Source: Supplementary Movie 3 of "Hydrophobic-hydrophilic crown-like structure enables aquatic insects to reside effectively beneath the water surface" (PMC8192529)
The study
Larvae of the meniscus midge Dixa longistyla (Diptera: Dixidae) live just under the water surface, lying with the ventral side towards it. The authors use light and electron microscopy, wettability measurements and behavioural tests to ask how the larvae stay there and move. They focus on five crown-like structures on the ventral side of the hind segments; the body ends in a terminal complex.

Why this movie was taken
It is part of a test of how the larva is held at the surface. A living larva, with no oil or detergent treatment described for this test, is filmed from above while it is forcefully sunk with a pair of forceps, and afterwards. Single view; no fluorescent marker, so colours and brightness do not report a molecule. The five crowns form the row of ring-like shapes, next to the larger terminal complex at the tail end. No clock or scale bar is printed; frame interval, playback speed and scale are not stated for this file.

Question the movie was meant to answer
What happens to the larva's position and posture, and to its crowns and terminal complex, during and after forced submersion?

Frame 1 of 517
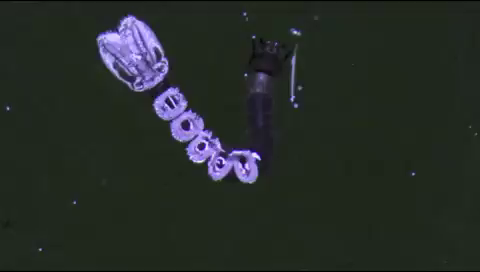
The larva is resting at the water surface, bent into the U that dixid larvae commonly adopt (PMC6684581), with only part of its hind body in contact with the air. The five crowns and the terminal complex shine as sharp, fringed patches, while the head, thorax and front abdomen stay dark, as expected if they hang just below the surface. With no label present, the contrast comes from reflected light, so the bright patches probably mark cuticle that is dry or meeting the air-water interface.

Each crown is a ring of cuticular hairs around a darker centre. The likely mechanism is that water-repellent hairs pin the edge of the water film, so surface tension holds the animal up without muscular effort. The crowns also carry wettable structures, which the study's oil test sets out to mask, so only part of each crown should repel water. The terminal complex is spread open, with paired plates and two small rounded structures at its base. In dixids this region carries the spiracles, so contact here would also give the tracheal system access to air, although one still frame cannot show gas exchange.

Forceps will soon break these contacts. The test is whether the crowns and terminal complex flood, close or keep air under water, and whether the larva regains its attachment and posture. No forceps are visible yet, so this is the undisturbed baseline.

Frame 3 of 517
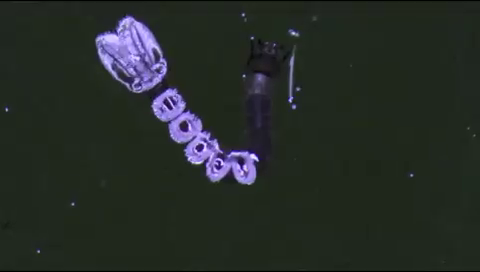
The larva is still at rest, held at the surface in the same U-shaped posture, and nothing has disturbed it yet. It shifts very slightly as a whole, but the small particles around it shift by about the same amount in the same direction. This fits a gentle drift of the surface film, or a small movement of the dish or camera, and not swimming.

The body bend, the spacing of the five crowns and the spread of the terminal complex do not visibly change. All of these bright patches keep their fringed outlines, so no crown shows signs of flooding or closing. That steadiness is compatible with passive support by surface tension, but so short an interval cannot exclude low-level muscle activity that holds the bend. The forceps have not appeared, so this remains the undisturbed baseline.

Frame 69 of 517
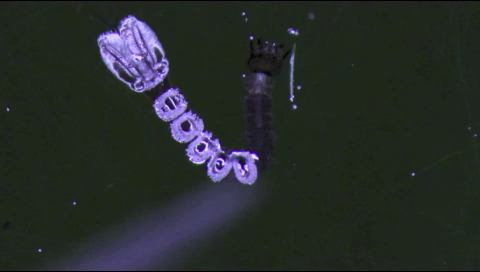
The larva stays anchored and does not respond as the forceps come in over the bend of its body, near the front crowns. The forceps appear only at the end of the interval and are strongly blurred while the crowns are sharp, so they are probably still above the water and not touching the animal. The water film beside the nearest crowns shows no visible dimple or distortion, and neither the larva nor the particles around it are pushed aside.

All five crowns keep their bright, fringed rims and dark centres, and the terminal complex remains spread. The air-water contacts are therefore probably still intact. The larva holds its U-shaped bend throughout, with no flick or swimming stroke, so the approaching forceps have not triggered a visible escape response, although they have only just arrived. This extends the undisturbed baseline up to the moment before pushing and still does not test how strongly the crowns hold.

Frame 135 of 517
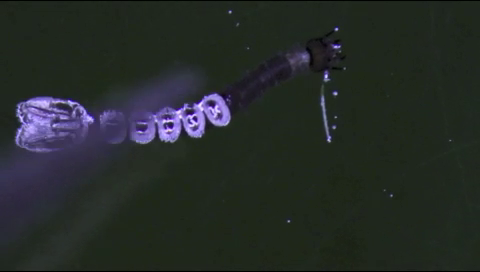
The larva's surface attachment yields to two pushes in quick succession but is not lost. From about frame 93 the forceps press the tail down: the terminal complex vanishes into a steep dent in the film and the crowns are squeezed together. Terminal complex and crowns are back by frame 102, so their contacts held or re-formed within a few frames. Around frames 110-114 a second dent opens over the tail while the crowns, crowded but visible, stay at the surface.

Once the glare of that dent is gone and no forceps are in view, the larva bends violently. Between frames 115 and 119 the front crowns curl round with the body, the bristled head end flashes brightly, probably as it meets the film, and the body then straightens by frame 122. The recoiling film may have started this, but folding and unfolding without the tool suggests strong muscle flexion, probably an escape response. The front body, at first swung towards the tail, ends on the other side, so the U has become a shallow bend.

By frame 123 all five crowns are separate, fringed rings, making lasting flooding unlikely. Bright bridges, perhaps joined menisci, link neighbouring crowns along one margin, and the base of the terminal complex is pinched, so recovery may be incomplete. The forceps are already back, blurred and probably above the water, over the hindmost crowns.

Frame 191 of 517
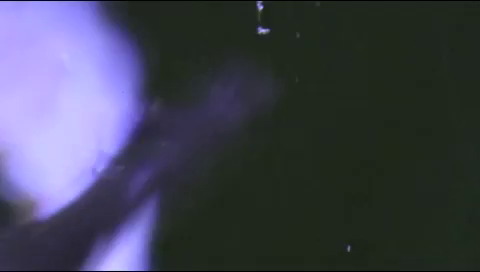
The larva stays attached through a further push, and the next one takes it under. At about frame 143 the forceps dent the film just in front of the crowns. The larva is swung round and rides the steep slope: by frames 151-153 the terminal complex and all five crowns are visible on it while the forceps still press. When they lift at about frame 159, it is in a tight bend with its head beside its tail, and the crowns in view are bright-rimmed. The contacts therefore followed the stretched film. The rounded structures at the base of the terminal complex show again, so the earlier pinching was reversible.

From about frame 170 the forceps press again and the larva disappears behind the dent. At frames 178-180 it emerges as a dim, blurred body curled into a ring, with no bright crown, so its hold has been broken and it is below the film. The curl tightens, which suggests active flexion, although water flow could contribute.

At about frame 187 the forceps plunge again beside the already sunken larva. By frame 190 its hind body is straight, with the crowns seen in profile for the first time as pale bumps, before forceps and glare hide it at frame 191. Whether crowns and terminal complex have flooded, closed or kept air is unresolved.

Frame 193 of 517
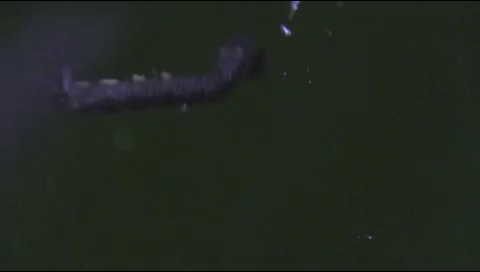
The larva is now clearly under water and free of the surface film: as the forceps withdraw, the glare of the dented film disappears and the whole animal stays behind. It lies on its side, hind body almost straight and front end curled toward the crown-bearing ventral side, unlike the earlier sideways U. Active flexion is likely, but the push or water flow could also have set this pose.

At least four crowns stand out as pale, low, flat-topped patches along the ventral edge; the fifth is not resolved. They are far dimmer than the resting crowns and lack their mirror-like shine. Trapped air layers often show a silvery sheen (PMC5453153), so pale hairs or cuticle could explain these patches at least as well as air. The viewing angle could hide such a sheen, so a thin air layer is not excluded.

The terminal complex no longer shows its spread plates, only a narrow upright process at the tail, with the rest blurred behind the forceps. It may have folded, possibly shielding the spiracles, as the hydrophobic lobes of a mosquito siphon do when submerged (PMC5316934), but the side view alone could narrow it.

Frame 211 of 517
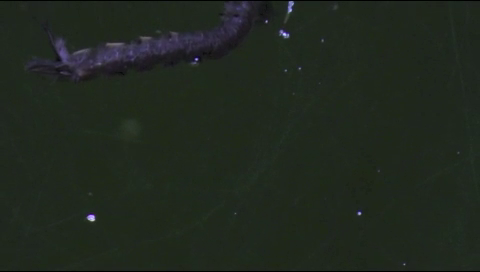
The larva stays submerged and almost motionless, with no swimming stroke or body flick. It tilts slightly as the forceps leave and shifts quickly at first, then slowly. Most of this shift, and nearly all of the slow part, is shared by the scratches on the dish floor, so the dish or camera mainly moved and the larva scarcely travelled over the floor. It therefore probably lies on or near the bottom and shows no sign of floating up, although depth cannot be read from focus, since larvae at the surface and these scratches can both look sharp.

Four crowns stay pale and sharp-edged along the ventral side but now look like thin strips. A slight roll, sharper focus or partial closing could thin them. They stay matte, without the bright reflection seen at the surface, so pale hairs or cuticle are at least as likely as trapped air.

The terminal complex is now clear: a dark-tipped process rises toward the crown side and a tapered bundle of dark, fringed appendages trails behind, forming a steady V. The broad plates seen at the surface are probably folded into this bundle. In another recording of this study a sunken larva's terminal complex is likewise closed, into a spindle. Folding could shield the spiracles, but the side view cannot show whether they are covered.

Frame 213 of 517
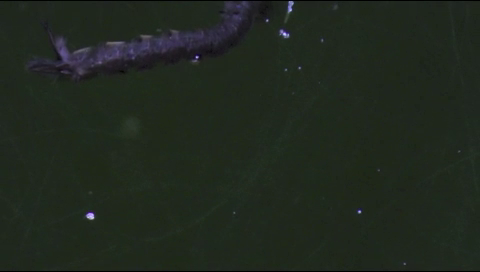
The larva stays submerged and shows no sign of recovery over these two frame steps, with neither a swimming stroke nor a change in body bend. The whole body shifts very slightly, but nearby particles shift by about the same amount in the same direction, so this is probably movement of the camera or dish and not the animal.

Four crowns keep the same thin, pale profiles along the ventral edge, and no bubble is seen leaving them. That is compatible with hairs holding air against the water, but such a short interval adds little and cannot rule out pale hairs or cuticle. The terminal complex also holds its V. Any air still carried is not visibly lifting or righting the animal, though the head lies out of view, so small movements there would be missed.

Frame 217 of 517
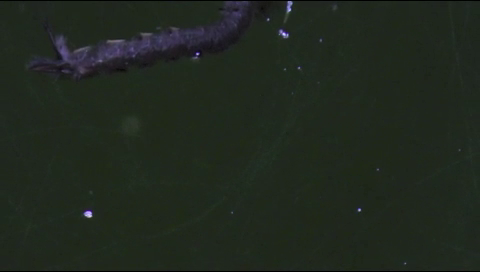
The larva stays submerged on its side and makes no visible attempt to swim, right itself or rise. Its straight hind body and curled front keep the same bend, and the terminal complex holds its V, so no muscle-driven response shows in the parts in view.

The four visible crowns remain pale, sharp-edged strips along the ventral side, neither fading nor shedding a bubble. Such steadiness would suit either pale hairs and cuticle or a stable, thin air layer.

The larva's slight shift is passive, because the scratches on the dish floor creep the same way by nearly the same amount. The particles creep unequally, some hardly moving, probably because a few float on the surface film while others lie deeper. The larva therefore stays almost still relative to the floor. A bright speck over the dorsal side slides slowly relative to the crowns, so it may be loose debris or a bubble, and it gives no evidence that the crowns are losing air.

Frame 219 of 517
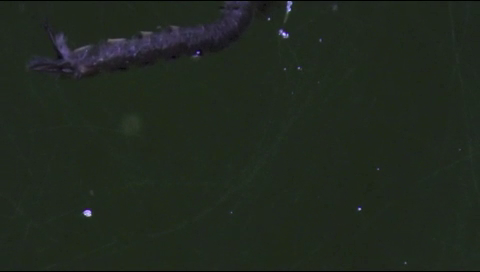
The larva stays under water on its side and makes no visible effort to recover: its straight hind body and curled front keep the same bend, and no swimming stroke or flick appears. Any shift of the body is barely detectable and leaves its shape unchanged, so it is more likely passive drift than muscle action. The head remains out of view.

The four visible crowns keep their thin, pale profiles and the terminal complex holds its V, with no bubble seen leaving either. If the crowns carry air, it is stable over this brief interval but is not visibly lifting the larva. Pale cuticle would look equally steady.

The bright speck on the dorsal side now keeps almost the same place relative to the crowns, so the earlier view that it drifts independently is less secure; it could be debris or a bubble resting against the body.

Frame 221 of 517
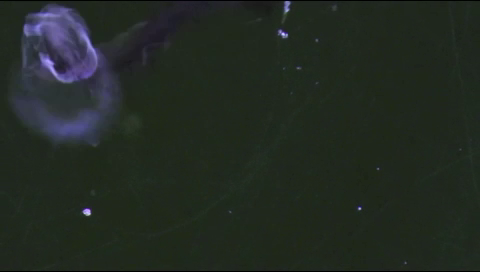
The larva abruptly leaves the dish floor and probably reaches the surface tail first. The front half blurs before the tail, so it lifts or swings before the hind end follows. Within one more frame the whole body is dim, tilted and out of focus, while the floor particles stay sharp and in place, so the animal itself moved. So sudden a start after a long still period favours active flexion, perhaps helped by the buoyancy of trapped air; this view cannot separate the two.

At the tail, the terminal complex is replaced by a bright-rimmed cup within a broad, hazy ring. This fits its water-repellent plates breaking the water film, with a meniscus or ripple around them, although a bubble held by the tail could look similar. In dixids this would bring the spiracles back to air. The crowns remain dim and blurred, with no bright rims, so they have probably not reattached.

The dorsal speck appears to travel with the body, so it is probably stuck to the larva and not drifting freely, as I first suggested.

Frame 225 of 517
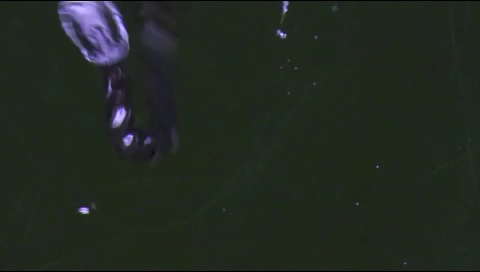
The larva has anchored its tail at the surface and is actively bringing the rest of its body up. The terminal complex keeps a bright, sharp outline, narrowing from a wide, shiny patch to a tapering oval, while the body swings beside it. Such a patch fits an air-water interface held by its water-repellent plates. The broad haze vanishes within a frame, so it was more likely a brief ripple or meniscus than a bubble.

The body first folds sharply just in front of the tail. The hind segments then straighten, moving the bend forward and bringing the front half alongside the tail. This fast reshaping strongly suggests muscle-driven flexion, with the tail as a pivot; the front half remains blurred, probably deeper.

The crowns return as thin bright arcs, then at least three show compact glints. They may be regaining contact or carrying air, but their broad, fringed resting rings have not returned, so full reattachment is unproven.

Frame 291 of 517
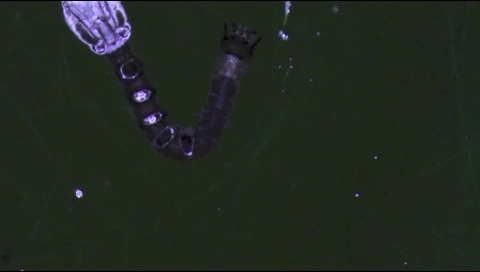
The larva has resettled at the surface by its tail, but its recovery is still incomplete at the crowns. Within about five frames the front half swings out from beside the tail into a V and comes into focus, probably by muscle-driven flexion about the anchored hind end. The dark, bristled head end is now in view, and no swimming stroke follows. The V then narrows slightly and slowly, while the larva and most particles drift together with the floor scratches, so that part is passive movement of the dish or camera.

The terminal complex is spread again, its plates and paired rounded structures bright and sharp. This strengthens the case for renewed air contact and argues against lasting flooding, and would give the spiracles access to air, although breathing itself cannot be seen.

All five crowns are separate and stable, but none shows the broad, fringed ring of the resting larva. Three have only thin bright outlines around dark centres, while the second and third from the tail are narrower and filled with glints. The crowns therefore probably lie just beneath a thin film, with their hairs still wet. The glinting pair may sit under a more curved film or hold small pockets of air. For now the terminal complex seems to be the main or only anchor.

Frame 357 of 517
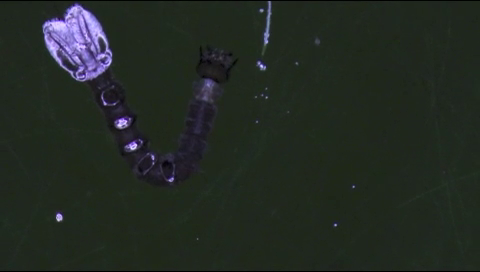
The larva stays settled at the surface, holding its V-shaped bend with no swimming stroke, flick or renewed flexion. It shifts early in the interval, but the floor scratches and surrounding particles shift almost equally, so the dish or camera mainly moved and the larva did not travel under its own power.

The whole terminal complex is now in view: its two broad plates are spread with a notch between them, their outer edges are fringed, and the paired rounded structures at the base are sharp. No part looks collapsed or lastingly flooded. This supports recovered air contact at the tail, although air reaching the spiracles is still inferred.

The five crowns keep their differences: the second and third from the tail remain narrower and filled with glints, while the others keep thin rims around dark centres. This pattern is therefore a stable state and not a brief stage of reattachment. Differently curved menisci are likely, but partial closing or trapped air remains possible.

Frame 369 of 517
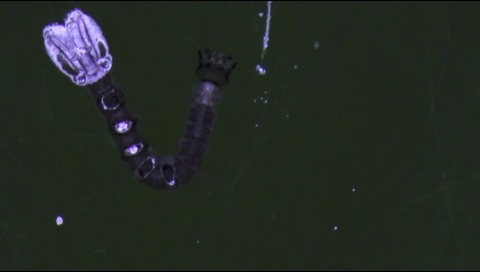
The larva remains at rest at the surface, with no swimming stroke, flick or renewed flexion. Its V-shaped bend and the gap between head and tail are essentially unchanged. The whole animal shifts slightly, mostly at the end of the interval, but particles on all sides shift by nearly the same amount in the same direction. This is therefore passive movement of the surface water, dish or camera, not locomotion.

The terminal complex stays spread and the five crowns keep their earlier differences, with glints still filling the second and third from the tail. The glints vary only slightly, as small changes in the angle of a reflecting interface could produce, so they give no evidence of crowns opening, closing or flooding. The contacts persist through this small disturbance without visible effort, which fits passive support by surface tension. Low-level muscle tone holding the bend cannot be excluded.

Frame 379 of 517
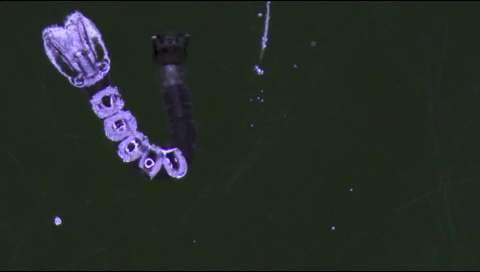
The larva now regains its full crown attachment, in sequence from tail to head and within about eight frames. The crown next to the terminal complex opens first, as a ragged C that becomes a broad, fringed ring one frame later, with a gap on one side. The second flares at that moment and is fully spread three frames later. The third starts to open next, and within one further frame it and the last two all show bright rims. This suggests a thin water film rupturing and retreating from water-repellent hairs, each contact lifting the next crown towards the surface. In a close-up recording from the same study, crown hairs pass from dark and wet to bright as they reattach, which supports this reading. Air held in the crowns could help the film break.

The head end starts to blur and swing towards the tail one frame before the first crown changes, so muscle flexion probably triggered the opening, but the spread along the row looks more like passive capillary action. Recovery is nearly complete: a bright bridge, perhaps a shared meniscus, still joins the two front crowns, and the outer fringe of the second crown from the front remains dark.

Before this, most likely only the terminal complex held, with the crowns just beneath the film.

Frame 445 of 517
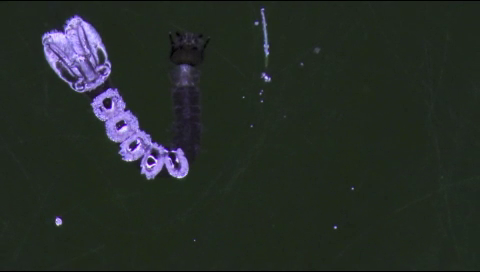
The larva keeps all five regained surface contacts and completes its recovery with a small postural adjustment. The bright bridge between the two front crowns shrinks to a faint edge within about 22 frames, as expected if their shared meniscus was draining or retracting from the hairs. The frontmost crown remains a U, open on the inner side of the bend, perhaps because bending crowds it there.

The head end eases away from the tail over the first 20 frames or so, flicks back towards it at frames 401-403, and swings out again by frame 406, ending slightly wider than before. Distant particles barely shift, so the quick flick and return are probably muscle-driven. As the flick happens, the dark outer fringe of the second crown from the front turns bright and the glints in the middle crowns change. The movement may therefore have tilted the body enough for the last wet hairs to break the film, although the timing alone cannot prove this.

The larva then stays almost still, its terminal complex spread throughout, which supports passive surface-tension holding once contact is restored.

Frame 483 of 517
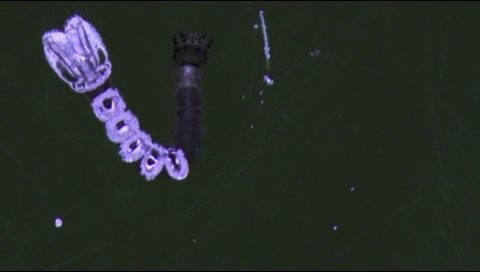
The larva is back in a stable resting state, with the terminal complex and all five crowns keeping their surface contacts. The terminal complex stays spread, and the crowns keep their spacing, broad fringed rims and individual glints. Renewed contact therefore persists without any visible stroke or repeated effort, which fits water-repellent hairs pinning the film edge, although low-level muscle tone may still hold the bend.

Only the front body moves: the head end eases slightly away from the tail, gradually, while the hind body stays in place. Nearby particles shift a little, unequally, and distant ones hardly move. Slow muscle adjustment or relaxation is possible, but weak water flow could also swing this unattached, submerged part around the anchored crowns.

The thin bright edge between the two front crowns persists for most of the interval, then looks broken or curled at the end. This could be the last of their shared meniscus retracting, but slight softening of focus makes that uncertain.

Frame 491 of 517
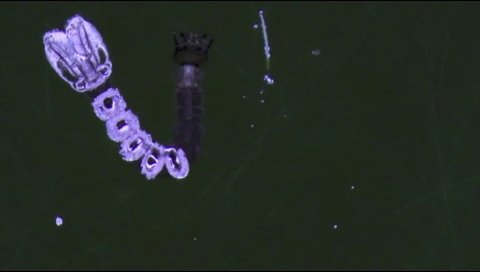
The larva stays at rest, with its terminal complex spread and all five crowns still holding the surface film, so the regained attachment needs no visible corrective movement. Its bend is essentially unchanged, and the slow easing of the head end away from the tail has stopped. The whole animal and the surrounding particles shift together only very slightly, which fits passive movement of the surface, dish or camera.

The thin bright edge between the two front crowns is continuous again within about one frame and then persists. My earlier suggestion that its broken, curled look marked the last of a retracting meniscus is therefore not supported; a brief change in reflection or focus is likelier. A small shared meniscus probably remains between these crowded crowns at the bend, although touching hairs could look similar. Either way, it does not visibly disturb their contact with the surface.

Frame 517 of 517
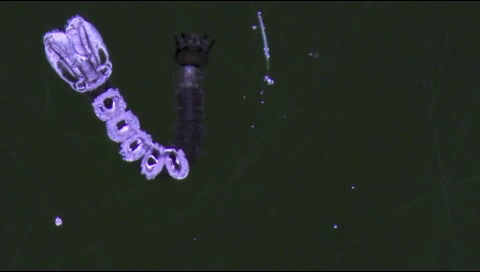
The larva ends the movie at rest at the surface, with its terminal complex spread and all five crowns still in contact with the film. Its V-shaped bend and the glints in the crowns stay the same, and no stroke or flick appears. The head end eases only very slightly further from the tail, while nearby particles creep a little in the other direction, so weak water flow or slow relaxation could explain it.

The thin bright edge persists along the open, inner side of the frontmost crown. It may therefore be the film's rim on that crown's crowded hairs, and not a bridge between two crowns as I proposed.

Overall, forced sinking broke the attachment only temporarily: the terminal complex probably regained the surface first, then the crowns from tail to head, after a long delay. Muscle flexion probably helped bring the body up and may have triggered the crowns' return, whereas the lasting hold fits passive surface tension on water-repellent hairs. Whether the crowns carried air under water remains open.

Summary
The larva hangs from the water surface by its terminal complex and five crowns, while its front body stays submerged. Water-repellent hairs probably pin the film, so surface tension bears the load. At frame 1 all contacts are spread and the body is bent into a U. Two quick pushes (about frames 93–102 and 110–114) dent the film, the larva then bends violently, and all contacts are back by frame 123. In the next push (about 143–158) it rides the dented film with its crowns still attached. A push from about frame 170 breaks its hold: by frames 178–180 it is curled below the film, and a last plunge follows near frame 187. By frame 193 it lies on its side, hind body straight and front curled, with at least four crowns pale in profile. It stays nearly still until frame 219. It then rises abruptly; at frames 221–225 the terminal complex meets the surface first while the body flexes about it. From about frames 228 to 370 the tail is spread but the crowns show only thin rims or glints, probably just under the film. Between frames 371 and 378 they open from tail to head, just after the head swings towards the tail. All contacts persist to frame 517. Real durations are unknown because the frame interval is not stated.

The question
The movie answers this partly. Position and posture are clear: the larva sinks (by about frame 179), lies still on its side (193–219), returns tail first (221–225) and resumes a bent posture at the surface within about five more frames. Reattachment is also clear: the terminal complex is spread again soon after surfacing, whereas the crowns regain broad, fringed contact only at frames 371–378. Neither is lastingly flooded. The underwater state is less certain. The terminal complex loses its spread form and probably folds. The crowns' pale, matte profiles could be hairs, cuticle or thin air, and the side view cannot show whether they close or the spiracles are covered. Muscle action and buoyancy cannot be separated during the rise.

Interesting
1. The terminal complex seems to hold the larva alone for about 150 frames before the crowns open in sequence. The head swing starts one frame before the first crown changes, and a later flick coincides with the last dark fringe brightening. Flexion may therefore trigger film rupture, with each new contact pulling up the next crown. The order is clear, the mechanism a guess. High-speed side views, including anaesthetised larvae, could separate capillary pull from flexion.

2. The second and third crowns from the tail glint brightly from surfacing until they open (frames 225–372), unlike the other three. They may hold air pockets under a thin film that help it rupture. Confidence is low, as curved menisci could look similar. Side-view imaging, or submersion after removing air by vacuum, would test this.

3. The larva coils violently after an early push (frames 115–122) yet lies still once sunk, then rises suddenly (frames 193–221). The stillness could be a defensive freeze, or recovery from handling; confidence is low from one animal with its head often out of view. Repeated trials varying the stimulus and dissolved oxygen, with dead larvae as a buoyancy control, would help.

